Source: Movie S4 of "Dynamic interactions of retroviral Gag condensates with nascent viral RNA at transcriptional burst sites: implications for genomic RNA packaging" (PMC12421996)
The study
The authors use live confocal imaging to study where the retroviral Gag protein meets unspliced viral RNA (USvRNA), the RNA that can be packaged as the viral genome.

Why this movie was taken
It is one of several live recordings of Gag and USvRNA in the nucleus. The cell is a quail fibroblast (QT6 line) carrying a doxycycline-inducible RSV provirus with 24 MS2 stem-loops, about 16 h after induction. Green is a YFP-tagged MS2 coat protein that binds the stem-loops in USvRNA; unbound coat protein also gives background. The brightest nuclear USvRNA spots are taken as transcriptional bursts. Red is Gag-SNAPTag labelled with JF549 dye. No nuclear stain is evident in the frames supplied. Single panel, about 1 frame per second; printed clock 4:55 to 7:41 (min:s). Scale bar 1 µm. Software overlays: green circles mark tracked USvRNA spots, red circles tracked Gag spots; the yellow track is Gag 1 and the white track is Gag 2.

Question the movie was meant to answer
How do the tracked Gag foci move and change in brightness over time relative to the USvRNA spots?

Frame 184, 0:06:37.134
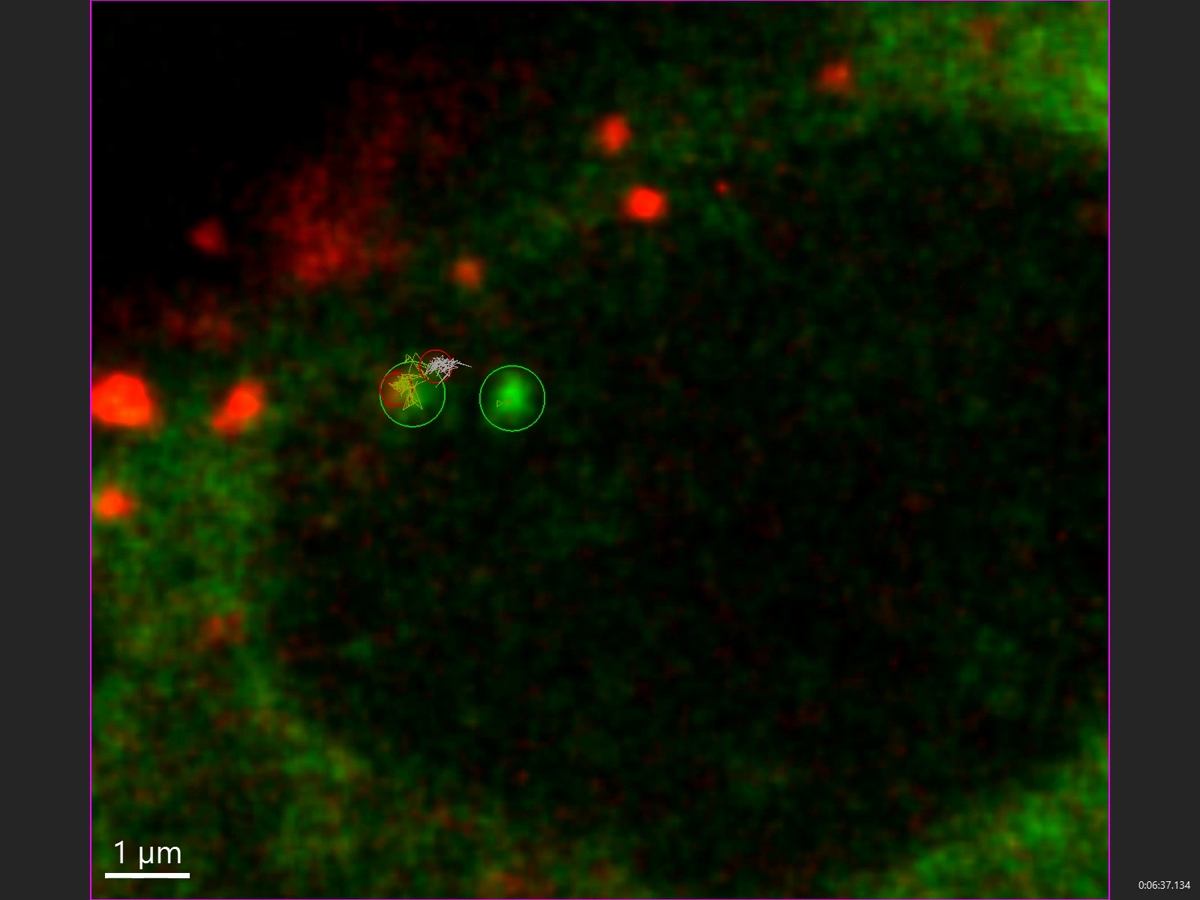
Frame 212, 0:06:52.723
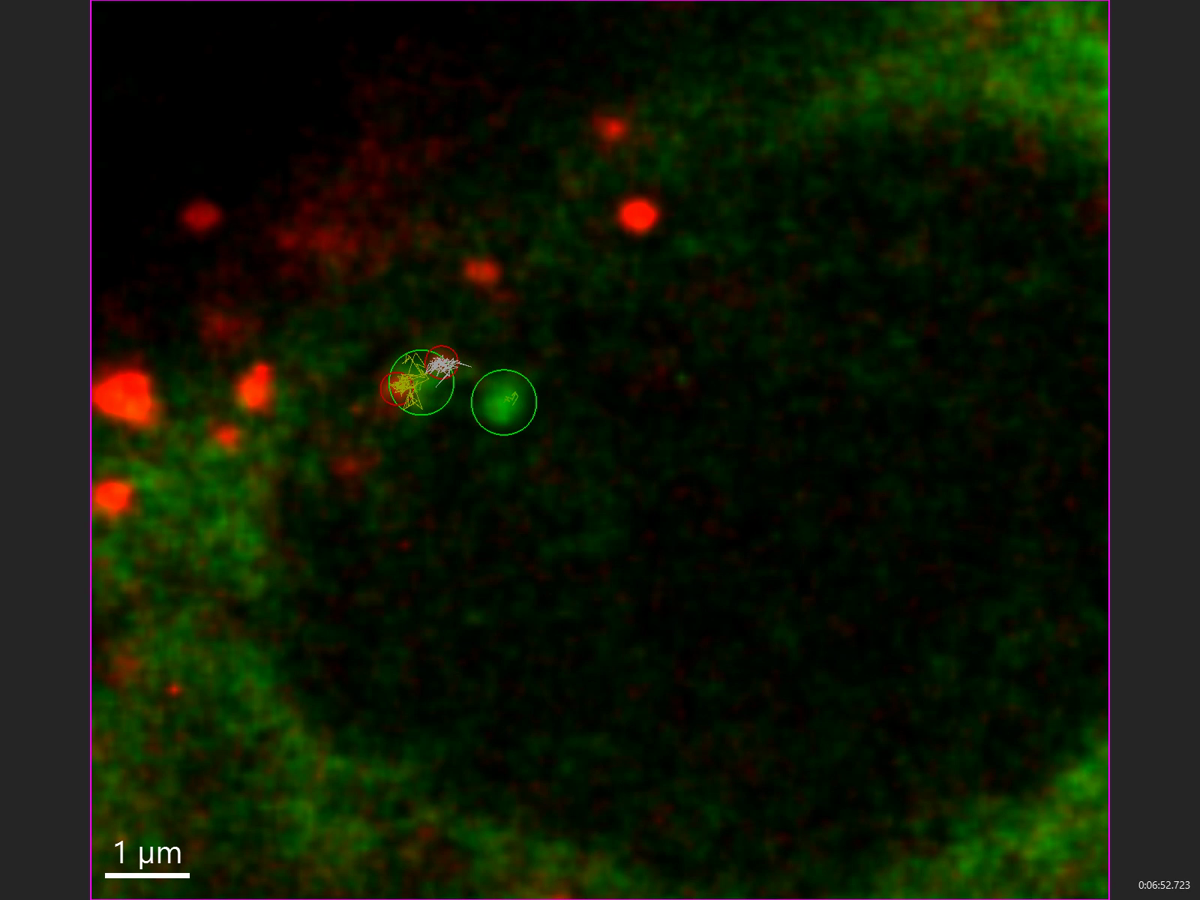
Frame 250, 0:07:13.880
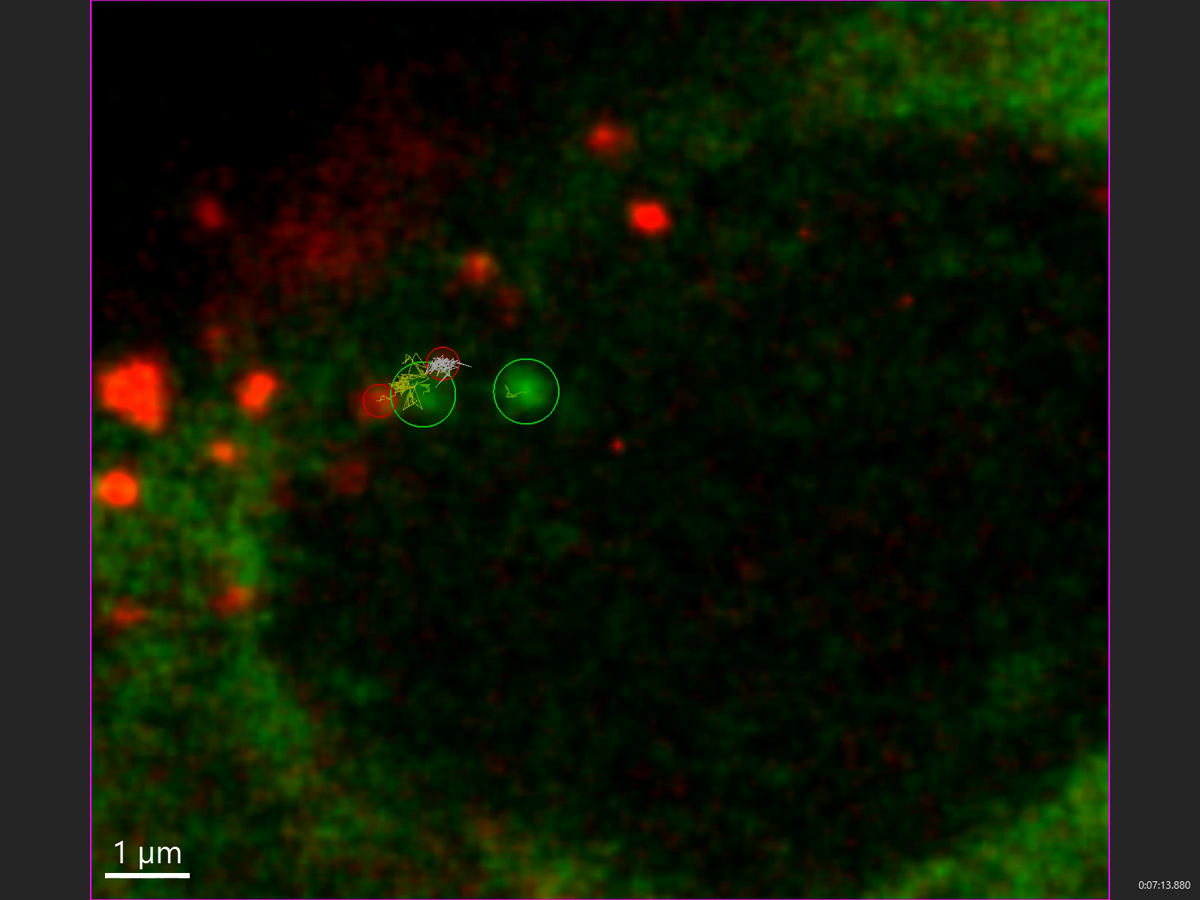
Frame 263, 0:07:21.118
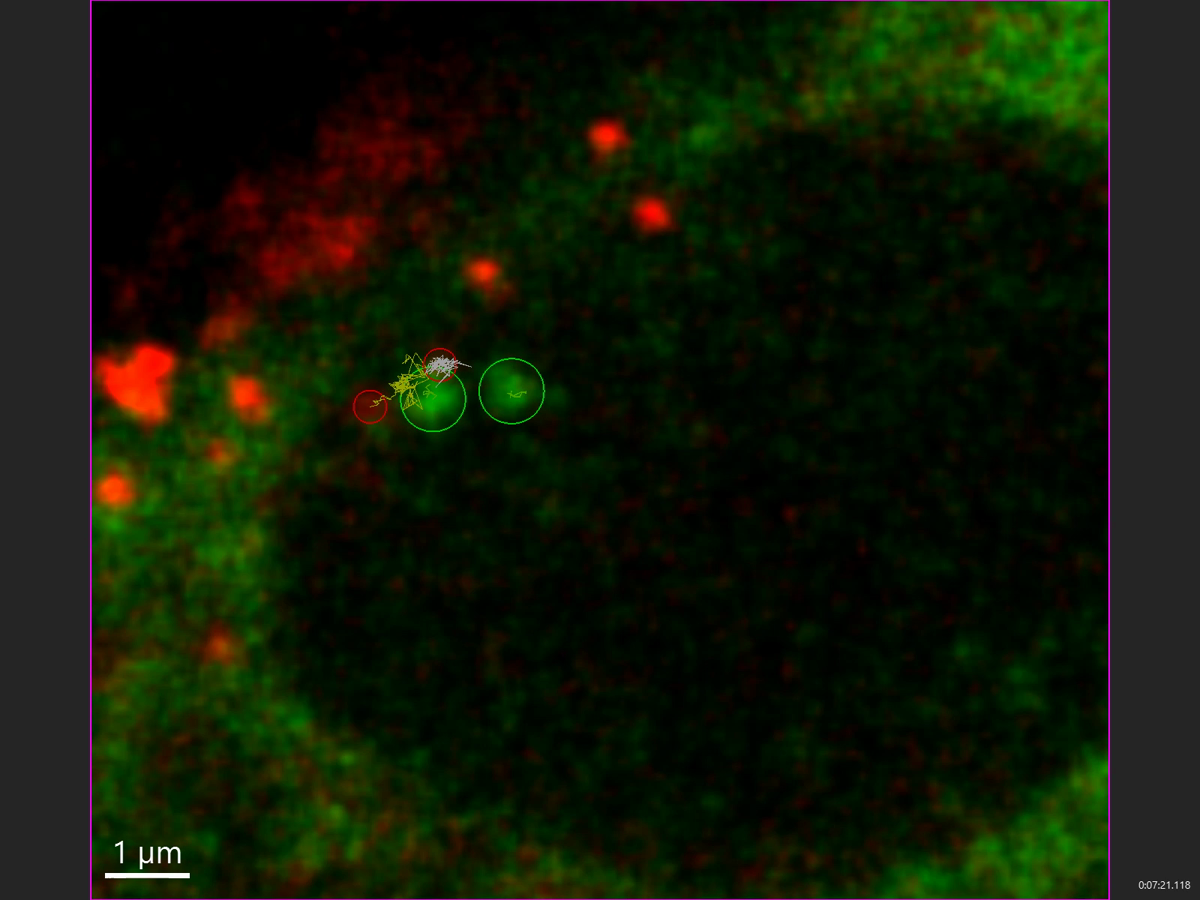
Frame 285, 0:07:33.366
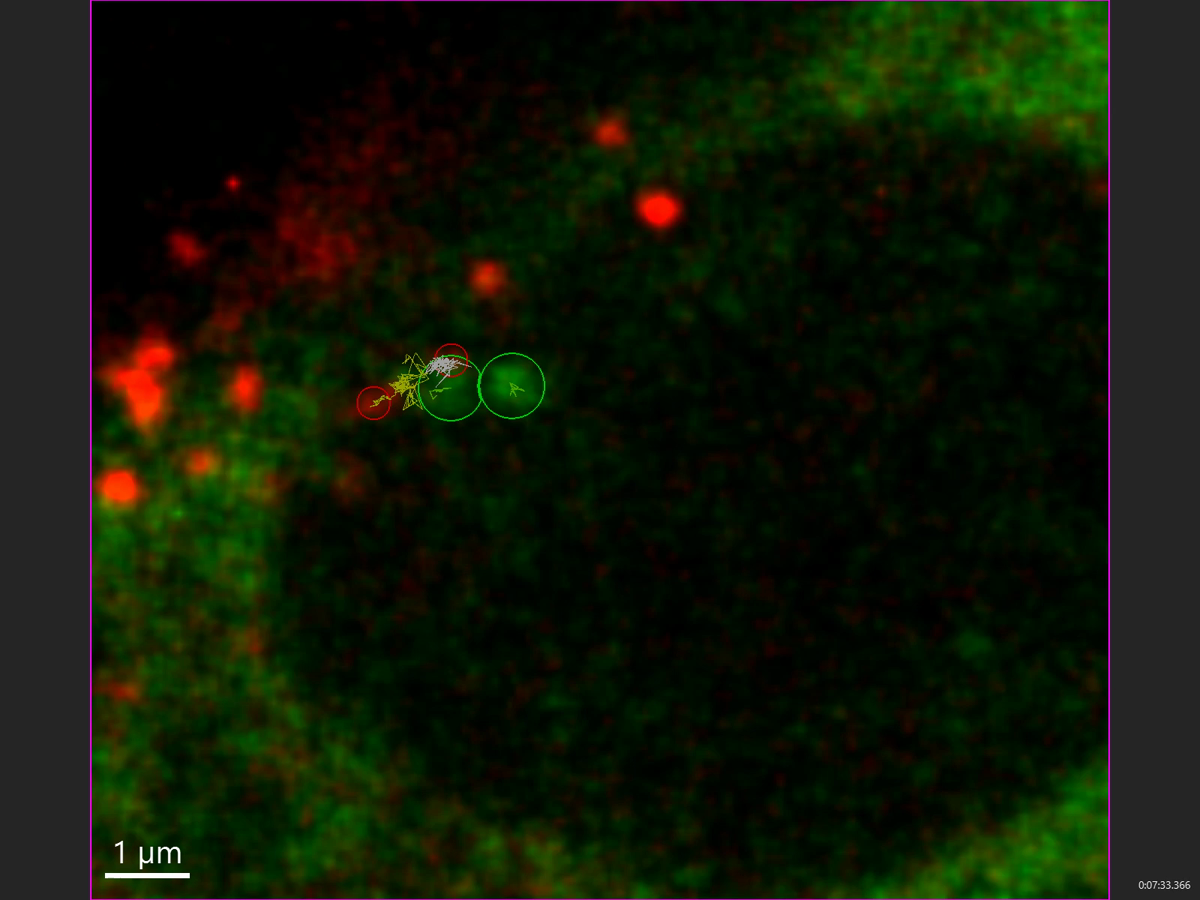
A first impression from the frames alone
Gag 1 leaves the RNA neighbourhood while the RNA moves the other way. Frames show: Gag lies over the outer RNA for about two minutes. Gag 1 then moves in small continuous steps toward the cytoplasm and ends about 0.75-0.95 µm away, while both RNA foci and the nearby nuclear edge shift inward. No RNA signal visibly travels with Gag 1 and no Gag remains over the RNA. Inference: a stable Gag-RNA complex or a shared chromatin pocket should move together, so opposite motion suggests that Gag is not coupled to the RNA or chromatin. Gag 1 could have been released from weak binding, be attached to the envelope, or be cytoplasmic Gag above or below the nucleus. A few Gag-bound RNAs below coat-protein detection could still have left with it.

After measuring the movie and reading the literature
Gag spot and viral RNA site drift apart
In one cell, a spot of retroviral Gag protein lying over a viral RNA production site became separated from it by almost a micrometre as both moved in opposite directions; the paper already plots this separation, and neither its cause nor true contact can be settled from one optical plane.

What cannot be tested comes first: this is one event in one cell, in one plane, without envelope or chromatin labels. True contact, release and export are not shown.

In a quail cell, a Gag spot (Gag 1) lies over the outer of two viral RNA bursts near the nuclear edge, then the two part. Their median distance grows from 0.11 µm at 355-395 s to 0.84 µm at 450-462 s, with no step above 0.18 µm after 375 s, so a late jump to another particle is unlikely. The stay is shorter than two unbroken minutes, because the pair separates to about 0.6 µm near 325 s.

The first reader was right about opposed motion. Gag 1 moves 0.34 µm outward and along the edge; the outer RNA moves 0.49 µm inward and the nuclear edge 0.23-0.33 µm. The RNA supplies 53-59% of the separation. Cytoplasmic regions do not shift.

Green on Gag 1 falls to local background at the end (22.7 against 16.6-24.2), although a small excess, about 5% of the burst core, is present at 425-445 s. Red at the RNA falls from 65 to 13-14, near mirror controls. A few RNAs below detection cannot be excluded.

Loose binding followed by release fits best, but weakly. The detrended Gag-RNA displacements correlate while together at lags of 5 and 10 images (0.33, 0.34), not at lag 1 (0.09), and other pairs also pass at lag 10. Independence from chromatin does not follow, because the two RNA sites themselves move unequally. Nor is Gag 1 shown going to the cytoplasm: its distance to the edge barely changes. Gag above or below the nucleus is a serious rival.

Two results narrow what I first wrote. Gag 2's early approach to the RNA is largely its own movement; only its late approach is mainly RNA movement. In S3, the same cell, Gag appears to move more than the RNA. I therefore make no general claim that nuclear motion makes or breaks contacts.

The separation is in the paper: Fig 3B plots it and the text says Gag 1 moved away. Figs 1C, 2B and 4B show similar parting in three other movies; Fig 5B and PMC7157774 show Gag and RNA travelling together. What remains is a modest caution that distance curves do not say which partner moved. Two-colour 3D tracking with lamin and chromatin labels would decide.

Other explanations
(1) Gag 1 above or below the nucleus, or on the sloping envelope, never bound (~25%). For: single plane, many cytoplasmic Gag spots nearby, coupling test weak. Against: Gag 1 remains projected over green-poor nucleus; lag 5 and 10 correlation while together.
(2) Both nuclear, on different structures that deform relative to one another (~12%). For: the two RNA sites move unequally and their spacing falls from ~1.1 to 0.95 µm, so opposed motion does not prove Gag is off chromatin. Against: no marker to test it.
(3) Gag 1 carries a few RNAs to the envelope, the authors' general model (~5%). For: edge-side motion; small green excess at 425-445 s. Against: green reaches local background and net approach to the edge is tiny; a few RNAs may be undetectable.
(4) Track switch, stage drift or overlay artefact (~3%). Against: no large step after 375 s, visible continuous red spot, no shift of cytoplasmic regions. Identity before ~350 s is less safe.

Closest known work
PMC12421996 (opened): the source; same event, separation plotted and named transient kissing; motion attributed to Gag. PMC7157774 (opened, passages): RSV Gag and viral RNA move together through the Sun1-marked envelope; same system, opposite outcome, with an envelope marker. PMC7696413, PMC6534382, PMC10462181, PMC10022681 (abstract openings in search only): HIV-1 Gag at transcription sites, and motion of transcribing loci and chromatin. Left as new: only the split of one separation into Gag and RNA motion, in one event. Four searches are not exhaustive.

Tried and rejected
Against my first reading: Gag 2 is not still throughout. From 295-305 to 375-385 s it moved (-0.25,+0.02) µm while the RNA moved (0.00,+0.32), distance 0.61 to 0.46; in the first 50 s, 0.61 to 0.39, Gag 2 did most of the moving. Only the later approach (0.46 to 0.25) is mainly RNA motion. S3 also goes against a general rule: the Gag ring moves about -0.6 µm in x, while the RNA ring, by eye in a check, moves only about +0.2 µm. Failed: S1 automatic tracks; S3 green-ring track, which locked onto the red ring, so its printed RNA share is meaningless; first linking of S4 tracks, fixed in 18; whole-region phase correlation, too insensitive to detect edge motion; polar edge finding, replaced by rows. Raw green on Gag 1 was contaminated by the yellow track, masked in 25. No co-movement control was measured by me in S6; I rely on Fig 5B.

